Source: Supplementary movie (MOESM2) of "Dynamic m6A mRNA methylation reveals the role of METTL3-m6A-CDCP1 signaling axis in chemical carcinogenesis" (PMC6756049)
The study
The authors examine m6A, a methyl mark on mRNA, in human cells transformed by chemical carcinogens and in bladder cancer cells. They alter the m6A methyltransferase METTL3, or its target mRNA CDCP1, and test cell behaviour, including proliferation, migration and invasion.

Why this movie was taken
It is one of a set of scratch wound movies. The cells are Cd-SV-HUC-1, human uroepithelial SV-HUC-1 cells transformed by long exposure to 10 µM CdCl2, here with METTL3 knocked out by CRISPR. Companion movies show Cd-SV-HUC-1-V2 cells (presumably the vector control) and CDCP1-knockout cells. A confluent monolayer in a 96-well plate was scratched with a pin tool and imaged by phase contrast in an IncuCyte, with scans set for every hour. There is one panel and no fluorescent marker. The yellow and blue are overlays, not stains; the paper does not define them, but yellow appears to mark the current open gap and blue the part of the original wound outside it. The printed clock runs from day 0, 0:00 to day 0, 20:00. No scale is given.

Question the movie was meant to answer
How do the wound edges and the gap change over time in cells lacking METTL3?

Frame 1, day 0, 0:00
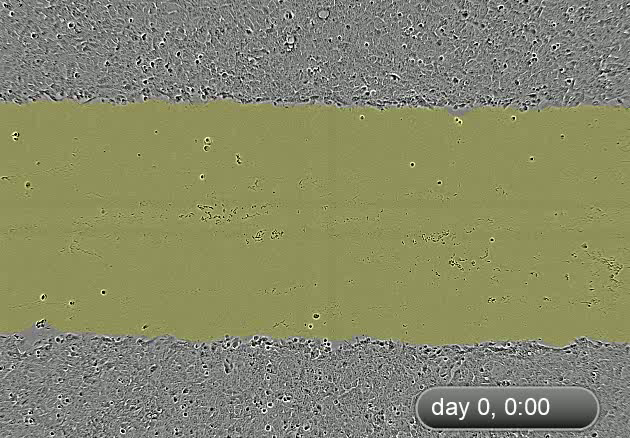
Two sheets of cadmium-transformed human uroepithelial cells face each other across a fresh scratch, and closing it depends on how well they move. In epithelial monolayers generally, losing neighbours on one side lets margin cells polarise: Rac and Arp2/3 build actin into lamellipodia, integrins grip the substrate, myosin pulls the cell body forward, and cells behind follow through their junctions. Division can add cells over 20 h, so closure does not measure migration alone.

These cells lack METTL3, the catalytic subunit of the main mRNA m6A methyltransferase. One known target, the CDCP1 transcript, encodes a membrane protein that is phosphorylated by Src-family kinases and promotes migration in other cancers. Lower CDCP1 output would be expected to slow the edges, but only the control movie can show that.

At time zero, closure has not begun: the open gap fills the whole wound, slightly over half the field's height. Both sheets are densely packed, and their margins are nearly straight, with no obvious broad protrusions. Compact, phase-bright cells line parts of the edges, probably injured or partly detached by the pin. Scattered round cells and fragments lie in the gap, some in rows along the scratch, probably residue of the removed monolayer.

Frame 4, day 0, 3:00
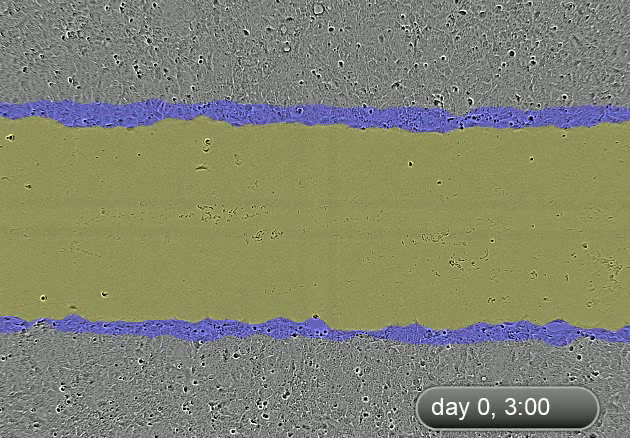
Both sheets have begun closing the wound: the gap has narrowed by roughly 16%, and the upper sheet has advanced somewhat farther than the lower. There is no clear lag, since about 6% of the width goes in the first hour and about 5% in each of the next two. Advance is thin and uneven at 1:00, nearly absent at a few points, then a continuous strip of cells lines each margin by 2:00. The compact cells that lined the edges largely give way to flatter ones by 1:00, so injured margin cells have probably respread or been shed quickly. Cell bodies lie within the newly covered strips, so the sheets are moving in as well as extending thin lamellipodia. Three hours is short relative to a typical cell cycle, so spreading and migration probably dominate over division.

The fronts remain cohesive but become gently scalloped, suggesting that some groups of margin cells pull harder than their neighbours. METTL3 loss therefore does not abolish motility, though slowing cannot be judged without the control.

Not everything in the gap is inert residue, as I suggested: a few isolated round cells flatten or elongate, so they are probably viable and attaching, while the rows of fragments stay put.

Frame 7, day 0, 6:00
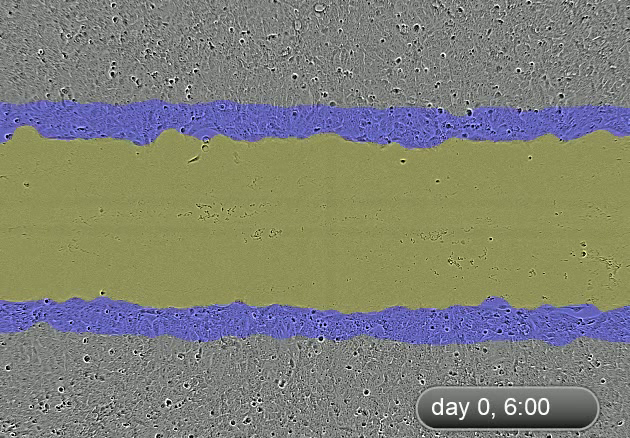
Both sheets are now in sustained collective migration. The gap loses about 13% of its starting width, somewhat less than in the first three hours, leaving about 70%; the hourly advance is already easing by 6:00. The two sheets gain about equally this time, so the small early lead of the upper sheet neither grows nor clearly disappears, and it probably reflects a local difference in the start.

Cells in the new strips look more spread, and some just behind the fronts seem elongated toward the gap, consistent with followers being drawn along through junctions. On the lower margin, smooth lobes, probably broad lamellipodia, push ahead by 4:00, then nearly stall as neighbours fill in beside them. Cohesion probably limits how far such leaders get, although fragments at their tips could also exaggerate the mapped edge. The upper front keeps a few lagging bays; beside one of them, a smooth tongue of the sheet touches the first of two round cells by 6:00.

One isolated cell near that front stretches into a spindle, supporting attachment and motility without neighbours. Migration without METTL3 is thus sustained, but division remains unresolved.

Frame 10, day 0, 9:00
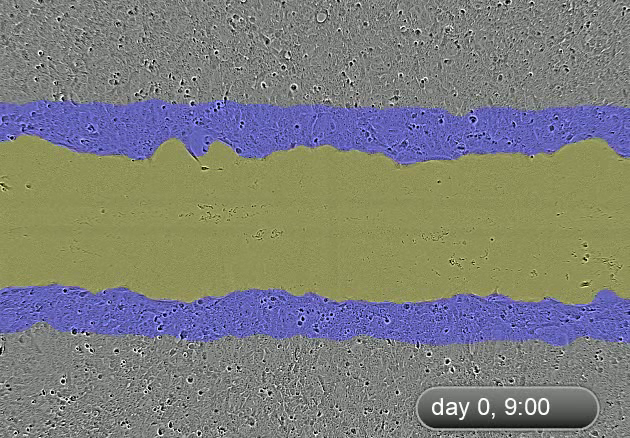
Both sheets keep migrating cohesively, but closure continues to ease: the gap falls to about 61% of its starting width, losing roughly 10% of that width against about 16% and 13% in the earlier intervals. The initial spreading of margin cells may be largely spent, leaving the slower pull on follower cells to set the pace. The two fronts again contribute about equally.

The upper front is more deeply scalloped because its bays lag while the cells between them advance. Local differences in traction or in damage from the pin could cause this. On the lower front, the earlier lobes barely gain ground as neighbours draw level, which fits restraint by cohesion.

The smooth tongue of the upper front extends past both members of the pair of round cells by 9:00, but they stay round at its tip, so contact has not clearly become joining. A thin spindle-shaped cell now lines one flank of the tongue. The isolated spindle cell shortens by 7:00, is compact by 8:00 and sends out a thin sideways process by 9:00, so its polarity is unstable without neighbours. Phase-bright round cells in the new strips could be dividing, dying or loosely attached.

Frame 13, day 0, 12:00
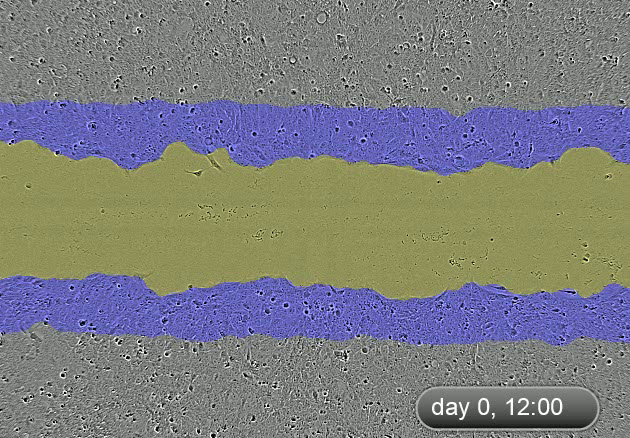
Both sheets keep closing the wound as cohesive fronts, but progress slows again. The gap falls to about 53% of its starting width, losing roughly 7–8% of that width against 10% before, with the two sides contributing about equally. Slower margin traction or growing drag from followers could explain this; loss of METTL3 need not.

Advance is now uneven along each front. Lobes of the lower sheet gain ground while some adjoining troughs barely move, leaving one steep step by 12:00. This revises my view that cohesion was holding its lobes back: restraint is local or temporary. On the upper front, one leading point nearly stalls as cells beside it move past, so leadership appears to shift between groups, while the deepest bays still lag.

At the narrow tongue between two of those bays, the spindle-shaped cell that lined its flank now stands out from the sheet, so a margin cell can partly pull free. The branched cell beside it is probably the isolated one followed earlier: the two touch by 10:00, yet their bodies remain distinct at 12:00, so this contact is loose. Division remains unresolved.

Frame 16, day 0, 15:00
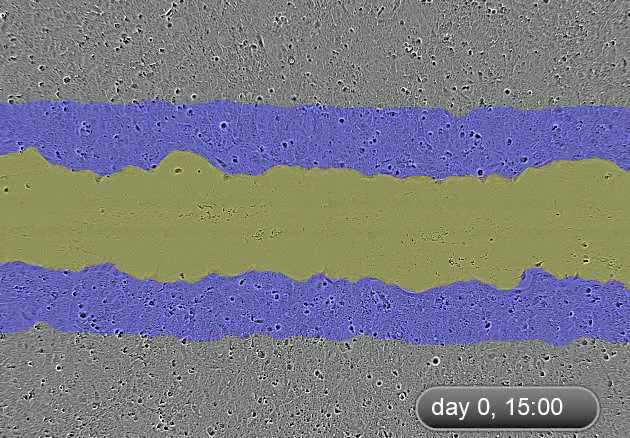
Both sheets keep closing the wound, and the slowdown has levelled off: the gap falls to about 45% of its starting width, losing roughly 7–8% of that width again, about equally from each side. Migration without METTL3 thus looks steady rather than failing.

The fronts advance partly by filling between leaders. On the upper front, the most advanced point gains little while its neighbours draw level, as expected if cells are coupled by junctions. The steep step on the lower front softens as trough cells move up. Elsewhere on that front, a group of cells surges, most clearly after 13:00, into a new steep-sided lobe. An elongated cell lies just ahead of it by 14:00 and across its tip at 15:00, so at least one leader is only loosely tied to the sheet. The lobe also reaches a patch of fragments, which may exaggerate its mapped tip.

Near the upper front, one isolated cell is elongated at 13:00, shortens by 14:00 and is rounded by 15:00. Retraction, mitotic rounding or death could explain this. Its companion is no longer distinct as the bay beside it fills, so it probably merged with the sheet.

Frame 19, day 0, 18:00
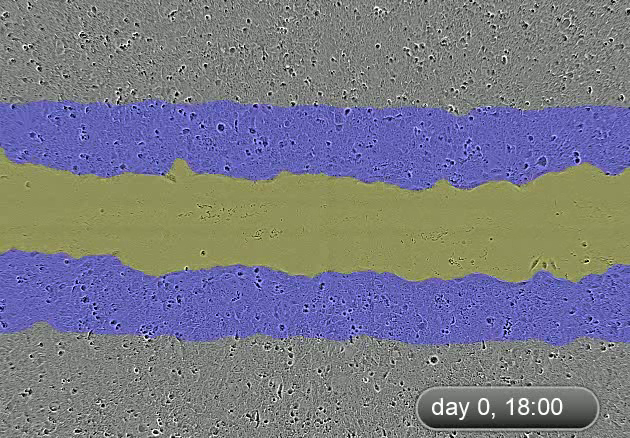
Both sheets keep closing the wound at nearly the same pace: the gap falls to about 39% of its starting width, losing 6–7% of that width, again about equally from each side. Collective migration without METTL3 therefore persists, with at most slight further slowing.

On the upper front, the widest bay narrows to a notch, about a third of its earlier width, mainly because cells flanking it advance toward each other, while its deepest point moves forward only about as fast as the rest of the front. Sideways spreading, perhaps helped by tension along the concave margin, would explain this. An isolated round cell in the bay ends up at its lip by 16:00, and a cell there, probably the same one, is stretched by 18:00; that would favour reversible rounding over death.

On the lower front, the recent surge stalls. The single elongated cell ahead of the lobe at 16:00 is followed by a second by 17:00 and a third by 18:00, all pointing into the gap, and the mapped tip has slipped back slightly. I probably overstated that surge: loosely connected leaders contributed to it. Neighbours meanwhile catch up.

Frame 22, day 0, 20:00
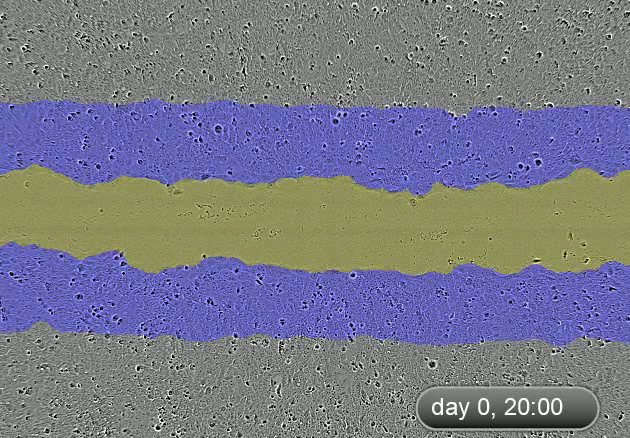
Both sheets are still migrating cohesively when the movie ends: the gap falls to about 35% of its starting width, losing roughly 4% of that width in two hours, with both fronts contributing equally. That hourly rate, about 2%, is nearly the same as in the previous three hours, so the sheets neither speed up nor arrest. Cells lacking METTL3 therefore cover about two thirds of the wound in 20 h. Whether they are slower than controls, and how much division contributes, remains unresolved. One large round cell in the upper strip has stayed round from 14:00 to 20:00, too long for an ordinary mitosis, so round shape alone is not evidence of division.

On the upper front, the remaining notch narrows by 19:00 and is gone by 20:00 as its flanks meet, supporting sideways filling. The stretched cell at its lip stays just outside the sheet. On the lower front, the spindle-shaped cells beyond the recent lobe separate further by 19:00; by 20:00 two stand alone in the gap while a third lies flat just ahead of the lobe. Some leaders thus outrun their neighbours, probably through weak junctions. Elsewhere, that front reaches an isolated round cell that first appeared there at 18:00, perhaps settled from the medium, so contact need not mean joining.

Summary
A scratch frees one side of an epithelial sheet. In other monolayers, margin cells then polarise, extend actin-driven lamellipodia, grip the substrate and pull followers through junctions. These cadmium-transformed uroepithelial cells lack METTL3, so transcripts that need m6A, including CDCP1, may be poorly expressed; in related urothelial cells, m6A added to CDCP1 mRNA raises its protein and migration (PMC7712571). Nothing here reports m6A or CDCP1.

At 0:00 the sheets have nearly straight margins, partly lined by compact, probably damaged cells. Advance starts within the first hour without a clear lag, uneven at first and continuous by 2:00. By 6:00 the gap is about 70% of its starting width, and cell bodies fill the new strips, so whole cells have moved in. Closure eases: about 61% remains at 9:00, 53% at 12:00, 45% at 15:00, 39% at 18:00 and 35% at 20:00. Early spreading followed by slower pulling of followers could explain this.

Both fronts stay largely cohesive but become scalloped. Lobes stall while neighbours catch up, and the upper sheet's widest bay fills largely from its flanks by 20:00.

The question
Both edges advance throughout, contributing about equally overall, and the gap shrinks to about 35% of its starting width without closing by 20:00. Closure is fastest at the start (about 16% of the original width in the first 3 h, 13% in the next), then settles near 6–8% per 3 h from 9:00, with no late arrest. The edges turn from nearly straight to unevenly lobed.

For this field, the movie answers clearly: 0:00, 6:00, 12:00 and 20:00 show the course. Set beside the companion wells, which start with similar gaps, this one closes more slowly: the vector cells keep about 59% at 6:00, 30% at 12:00 and 11% at 18:00, and are nearly closed by 20:00, while CDCP1-knockout cells keep about 72%, 46% and 27%, and 23% at 20:00. That fits METTL3 supporting wound closure, and CDCP1 loss need not explain all of it. The vector well slows too, so easing is not peculiar to METTL3 loss. These are single movies; replicate wells are needed, and division and migration are not separated.

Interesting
1. Leadership shifts: advanced points stall as neighbours draw level (upper front, 9:00–15:00; both fronts later). Leader status may be temporary and limited by junctional drag; in another epithelium, a leader's territory extends only as far as forces are correlated in the sheet (PMC6110746). The shifts are fairly certain, the cause is not. Track labelled cells with traction force microscopy, and weaken E-cadherin.

2. A few spindle-shaped cells move ahead of a lower lobe, one from 14:00 and three by 18:00, two of them alone in the gap by 20:00. Weak junctions or partial epithelial–mesenchymal transition could explain this. Separation is moderately certain, though mapping may exaggerate the earlier lobe. Count detachments in control, knockout and METTL3-rescued cells, and stain E-cadherin and vimentin.

3. Isolated cells near the upper front alternate between stretched and rounded (6:00–18:00), possibly from unstable adhesion, mitosis or death. Shape change is clear for some, but identity across hourly scans is uncertain. Image every few minutes with nuclear, death and paxillin reporters. Repeating the wound assay with division blocked would also separate proliferation from migration.

